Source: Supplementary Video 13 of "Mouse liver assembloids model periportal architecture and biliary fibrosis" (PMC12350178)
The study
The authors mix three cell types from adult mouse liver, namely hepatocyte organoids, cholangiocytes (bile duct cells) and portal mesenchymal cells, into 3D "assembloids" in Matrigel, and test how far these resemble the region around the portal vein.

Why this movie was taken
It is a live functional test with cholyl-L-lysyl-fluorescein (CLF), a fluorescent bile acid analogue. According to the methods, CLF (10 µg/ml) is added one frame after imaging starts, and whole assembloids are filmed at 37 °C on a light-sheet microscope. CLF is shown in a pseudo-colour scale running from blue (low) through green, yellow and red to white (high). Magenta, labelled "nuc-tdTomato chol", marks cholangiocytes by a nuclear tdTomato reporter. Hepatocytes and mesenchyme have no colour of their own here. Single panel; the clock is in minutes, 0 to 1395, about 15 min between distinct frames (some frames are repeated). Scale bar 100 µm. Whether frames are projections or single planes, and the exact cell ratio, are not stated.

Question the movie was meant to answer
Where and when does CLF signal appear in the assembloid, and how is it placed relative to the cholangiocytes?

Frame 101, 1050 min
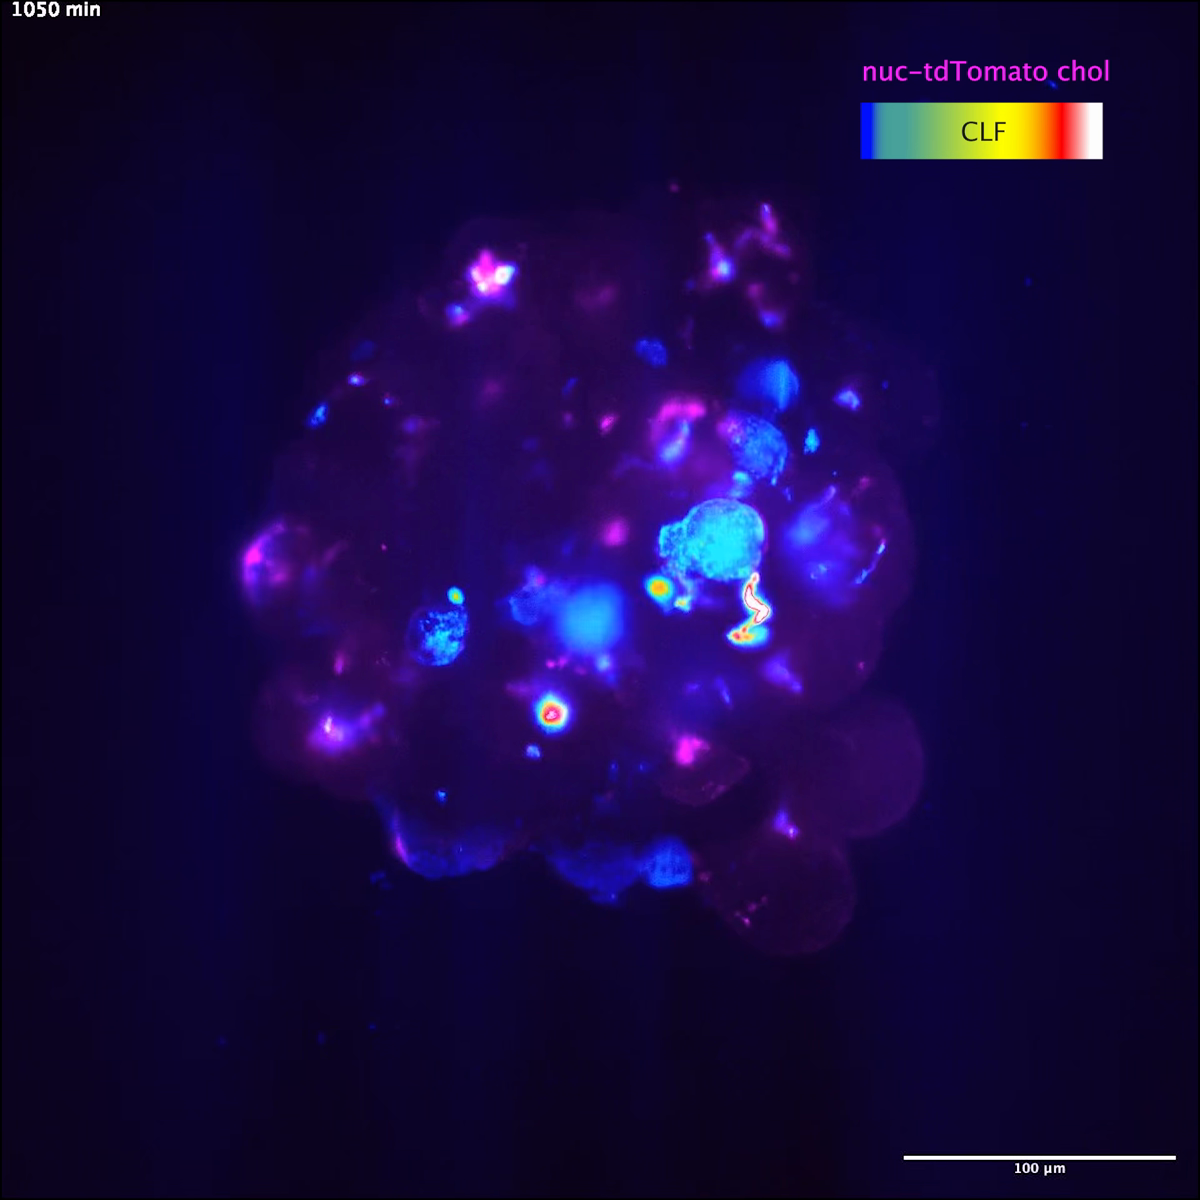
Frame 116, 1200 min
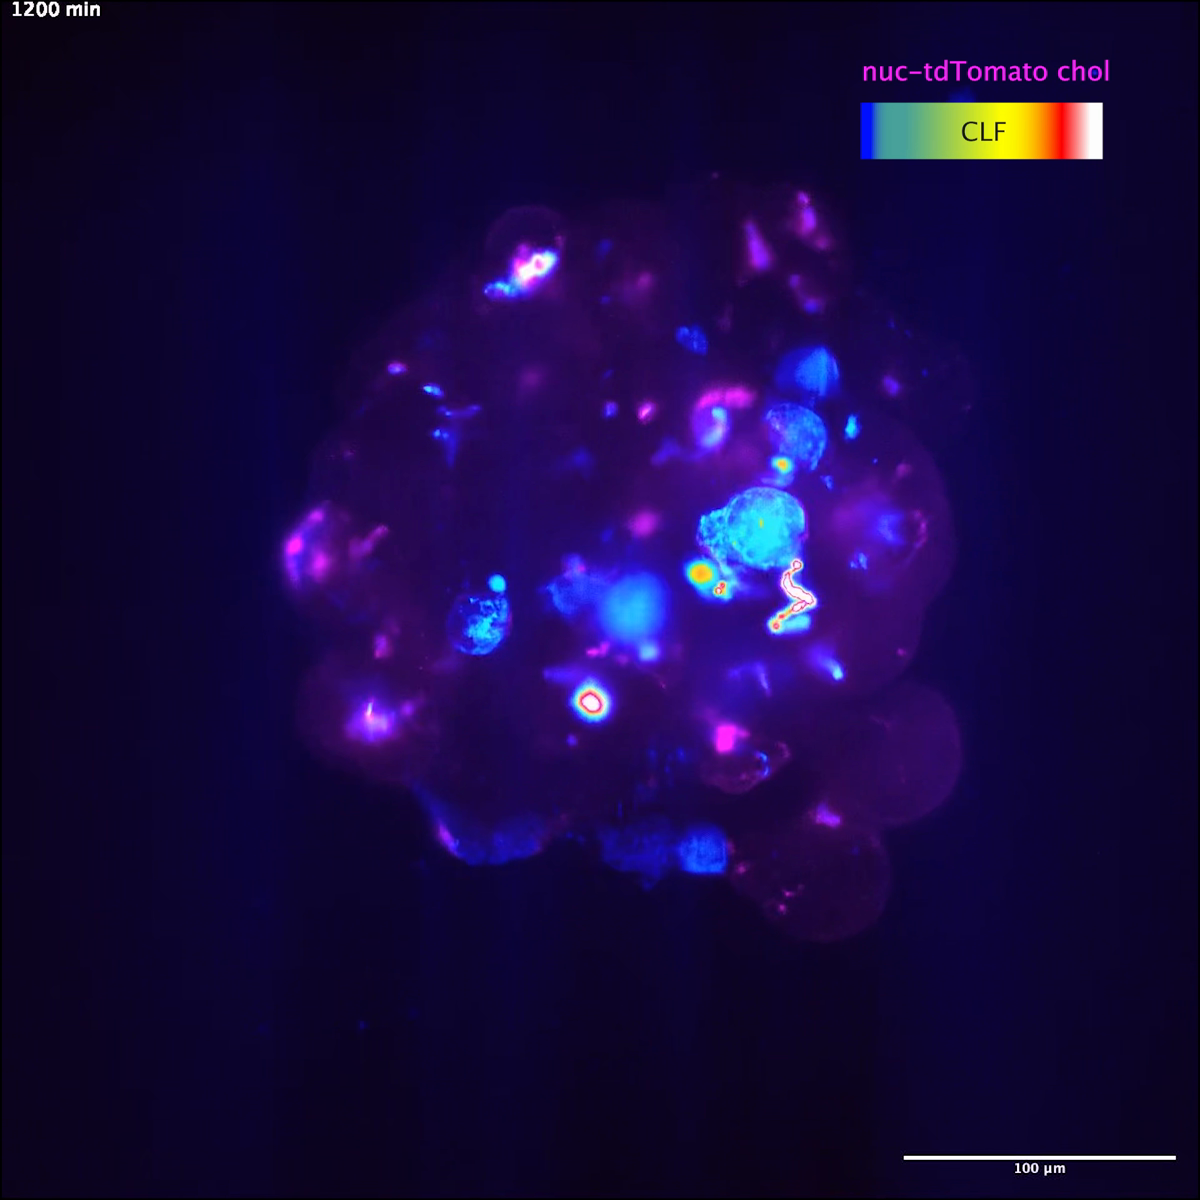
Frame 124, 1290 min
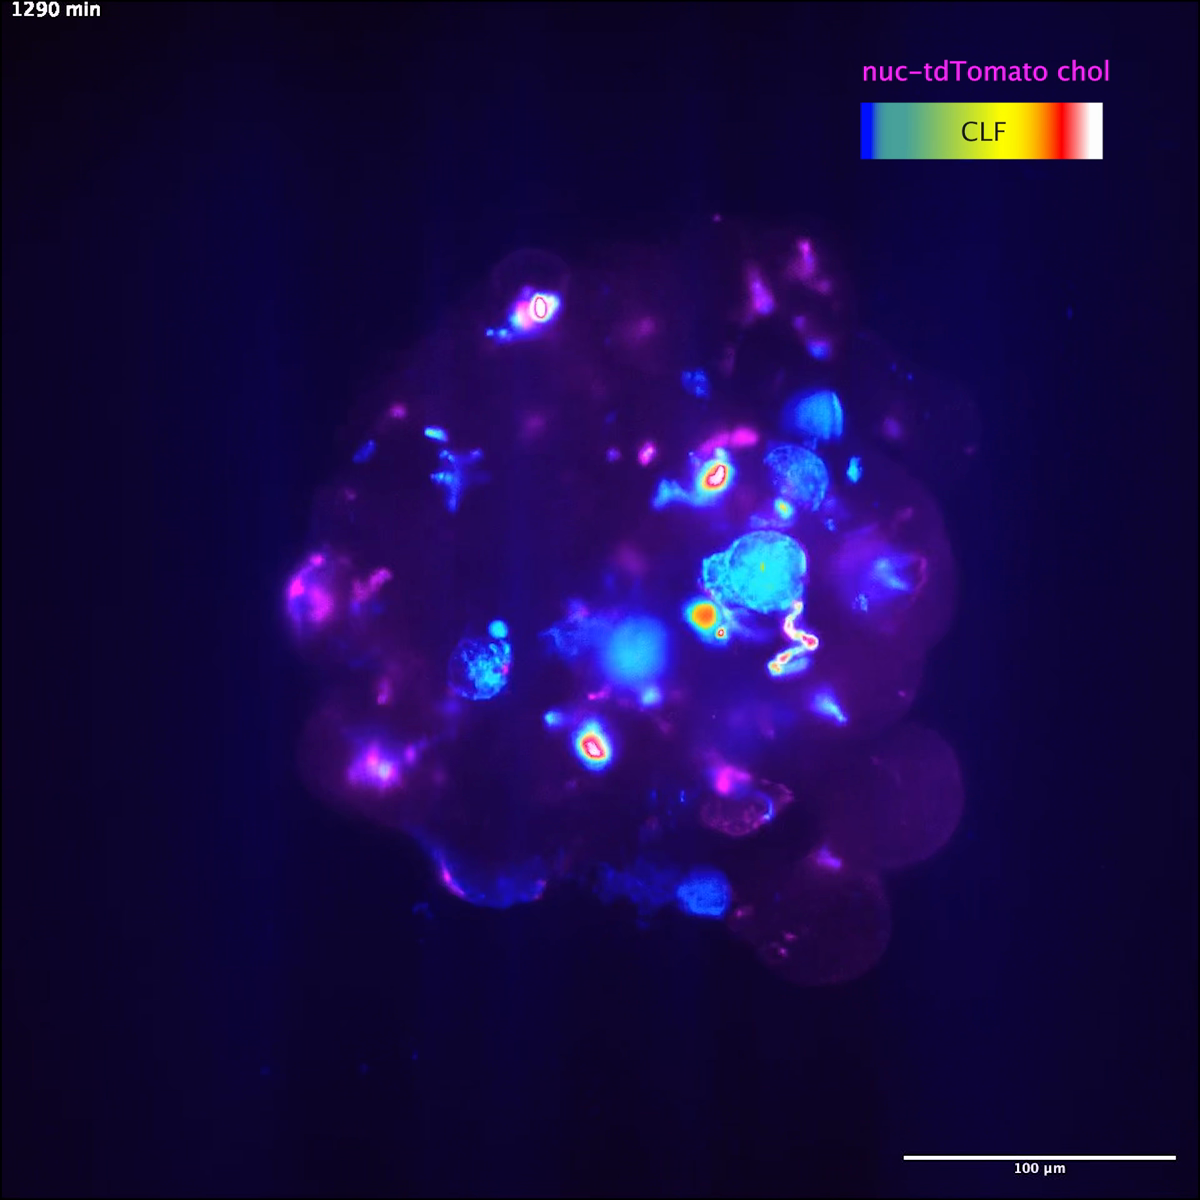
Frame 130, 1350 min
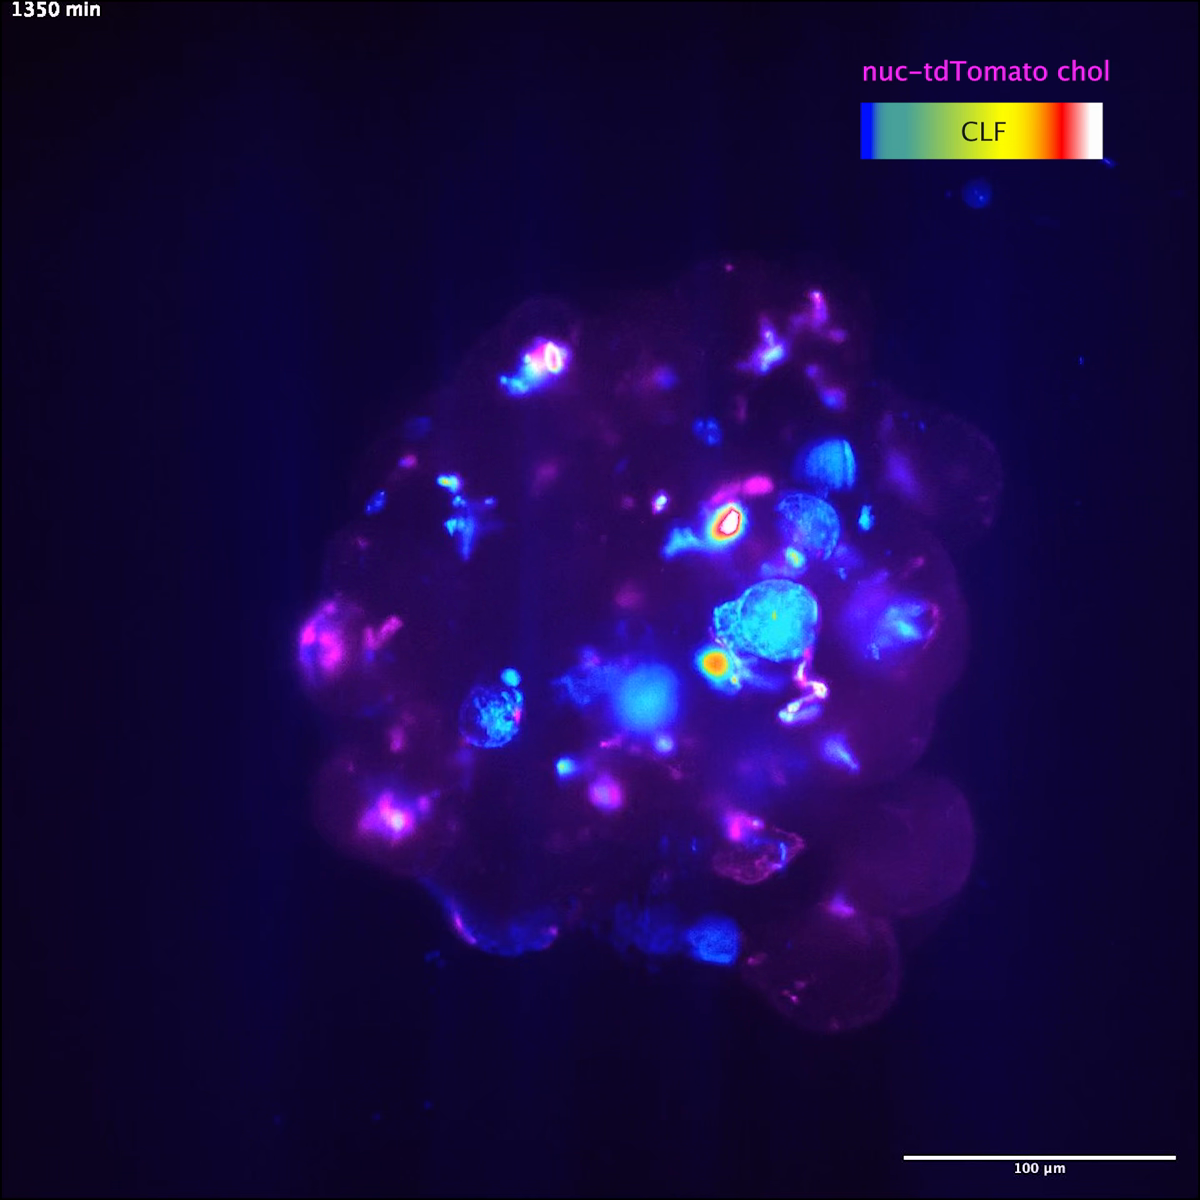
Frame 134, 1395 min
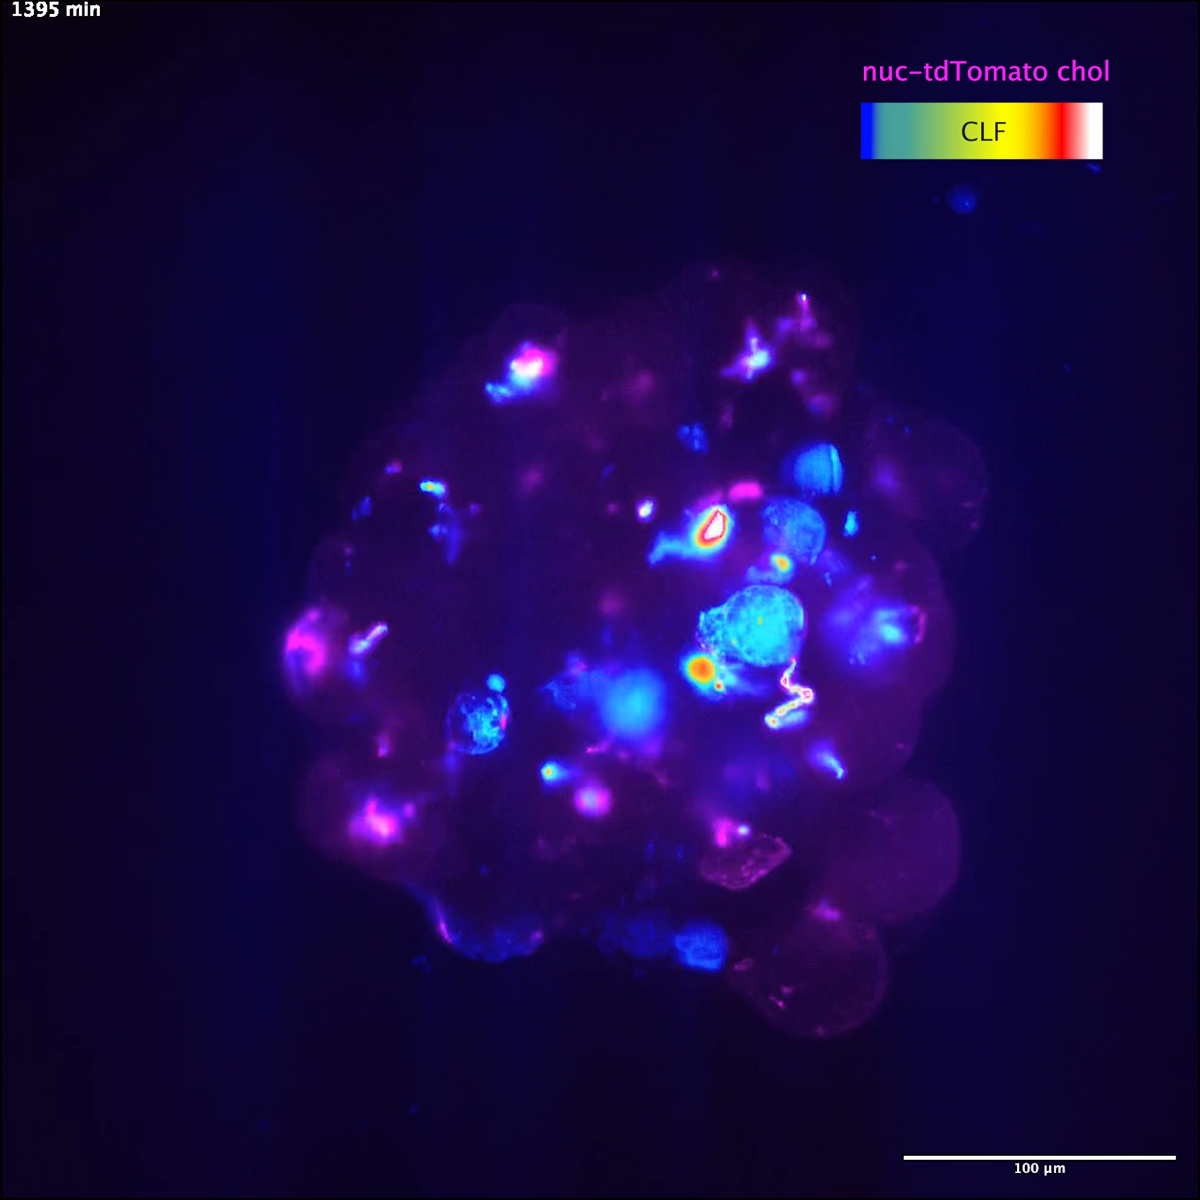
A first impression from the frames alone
Late filling of a compartment at the cholangiocyte contact after about 20 hours. Frames: a strand that had come and gone for hours brightens from about 1215 min, saturates by 1275-1290 min, and rounds into an oval core that widens from about 6 to 8 µm and persists to the end. The granular patch and granular body beside it do not change with it. Inference: a blocked outlet, a newly sealed hepatocyte-cholangiocyte junction, or a newly joined canaliculus could each cause this. A delay this long after dye addition suggests a change in the tissue more than slow dye arrival.

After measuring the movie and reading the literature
A bile duct pocket fills after twenty hours
In one lab-grown piece of mouse liver, a small pocket beneath the bile duct cells fills with a glowing bile acid about 20 hours after the dye was added; the paper already shows this filling as bile flow into a duct, but under time labels that do not seem to match the movie.

Hepatocytes take up bile acid and release it into canaliculi, which should drain into a duct lined by cholangiocytes. The first reader saw one compartment beneath the main cholangiocyte group fill about 20 hours after dye addition. That filling is real: 1 event in 1 assembloid. In stabilised crops the core stays dim (0.29-0.37 on an ordinal 0-1 scale) from 930 to 1200 min, climbs through 0.52, 0.67 and 0.76, and is at the display ceiling from 1275 min to the end. Its hot outline grows from 41 to 120 µm² between 1260 and 1395 min. Granular body, patch and background stay flat, so gain or general focus does not explain it. A small blob 29 µm away does drop abruptly as the core starts to rise, so local movement is not excluded.

The cause is untested: no depth, membrane marker, raw intensity or bleaching test is available. Dye was at this site within 90 min, and a forked strand ran through it at 420-720 min. The left branch, visibly joined to the core, was nearly dark at 975-1140 min and brightened with it, though frame-to-frame changes correlate only at 0.42. I infer a connected space that switched to net filling, not late dye arrival.

The timing is not peculiar to this arc: 4 of 12 other listed hot sites also peak after 900 min, and 10 of 13 sites fall below half their maximum by the end. In Video 12 a cholangiocyte-ringed pocket filled, emptied, refilled and emptied again. Intermittent filling is therefore my leading reading, at about 45%. Against it, this core never empties before the movie stops, and a pocket in Video 16 stays hot throughout. Lasting blockage, a dilated hepatocyte canaliculus and movement in depth all remain possible.

The source paper already shows the event. Extended Data Fig. 9h pictures this compartment, with the same nuclear arc, branch and oval core, as transport into the duct. Its last panel, labelled 300 min, matches the movie by eye at about 1245-1260 min; at 300 min the movie shows only a faint strand. Three of four zoomed panels disagree with the movie clock, while the text speaks of near-native timescales. A different time zero, slice or a labelling error could each explain this. Earlier co-cultures report biliary accumulation in 1-6 h, and canaliculi are known to open and close repeatedly. What remains is the clock disagreement and the question whether duct pockets refill in cycles.

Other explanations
1. Outlet newly blocked or junction newly sealed, so dye backs up (about 20%). For: the core enlarges, the branch brightens with it, and neither fades in the last 2 h; the Video 16 pocket also stays hot. Against: the Video 12 pocket empties. No outlet is visible. Differs from the main reading only in permanence.

2. A new canaliculus or junction opens late (about 10%). For: the branch was nearly dark at 975-1140 min and returns as the core rises. Against: the same fork was continuous at 420-720 min, so at most a reopening.

3. Dilated hepatocyte canaliculus beside the cholangiocytes, not a duct lumen (about 15%). For: pockets away from this arc behave alike; hepatocyte-only Video 3 has late hot spots. Against: the close in-plane fit under the arc. Not excluded.

4. Movement in depth (about 10%). For: large sample jitter, nuclei change arrangement early, and a nearby blob changes abruptly at 1215 min. Against: granular body and patch are flat, and the rise is graded over five frames and lasts 2 h.

5. Display effect: saturation exaggerates the last step and the widening after 1275 min, but cannot create the rise before it.

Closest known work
Nearest is the source, PMC12350178 (opened): the same event, shown as transport to the duct. What is left as new is only the delay on the movie clock, the enlargement curve, and the clock disagreement.

PMC8185093 (opened): mouse hepatocyte-cholangiocyte organoids; CLF in canaliculi by 30 min and in biliary tissue after 6 h, also in tdTomato-positive lumens. Same direction; earlier, after a 30 min pulse; no filling cycles in the passages read.

PMC13334853 (opened): human hepatobiliary spheroids; CLF in canaliculi at 30 min, in duct-like structures by 60-120 min. Same transfer, far faster.

PMC4867683 (opened): canaliculi repeatedly open and close and expel content to a neighbour. Hepatocytes only.

PMC12893922 (human assembloids, opened): my search returned no CLF passage.

PMC10481669 and PMC9930133 (not opened; search entries): canalicular response to impaired flow or pressure; a lead for the blocked-outlet rival.

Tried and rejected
Gain, bleaching or global focus: rejected, granular body, patch and background flat; local movement in depth is not rejected. Repeated frames: 40 removed. Drift: stabilised (the first registration failed on an argument). That a late fill is special to the cholangiocyte contact: rejected, 4 of the 12 other listed sites also peak after 900 min. Slow first arrival of dye: rejected, dye is at the site within 90 min. Not possible here: depth, raw intensities, pixel matching to the figure, statistics over assembloids.

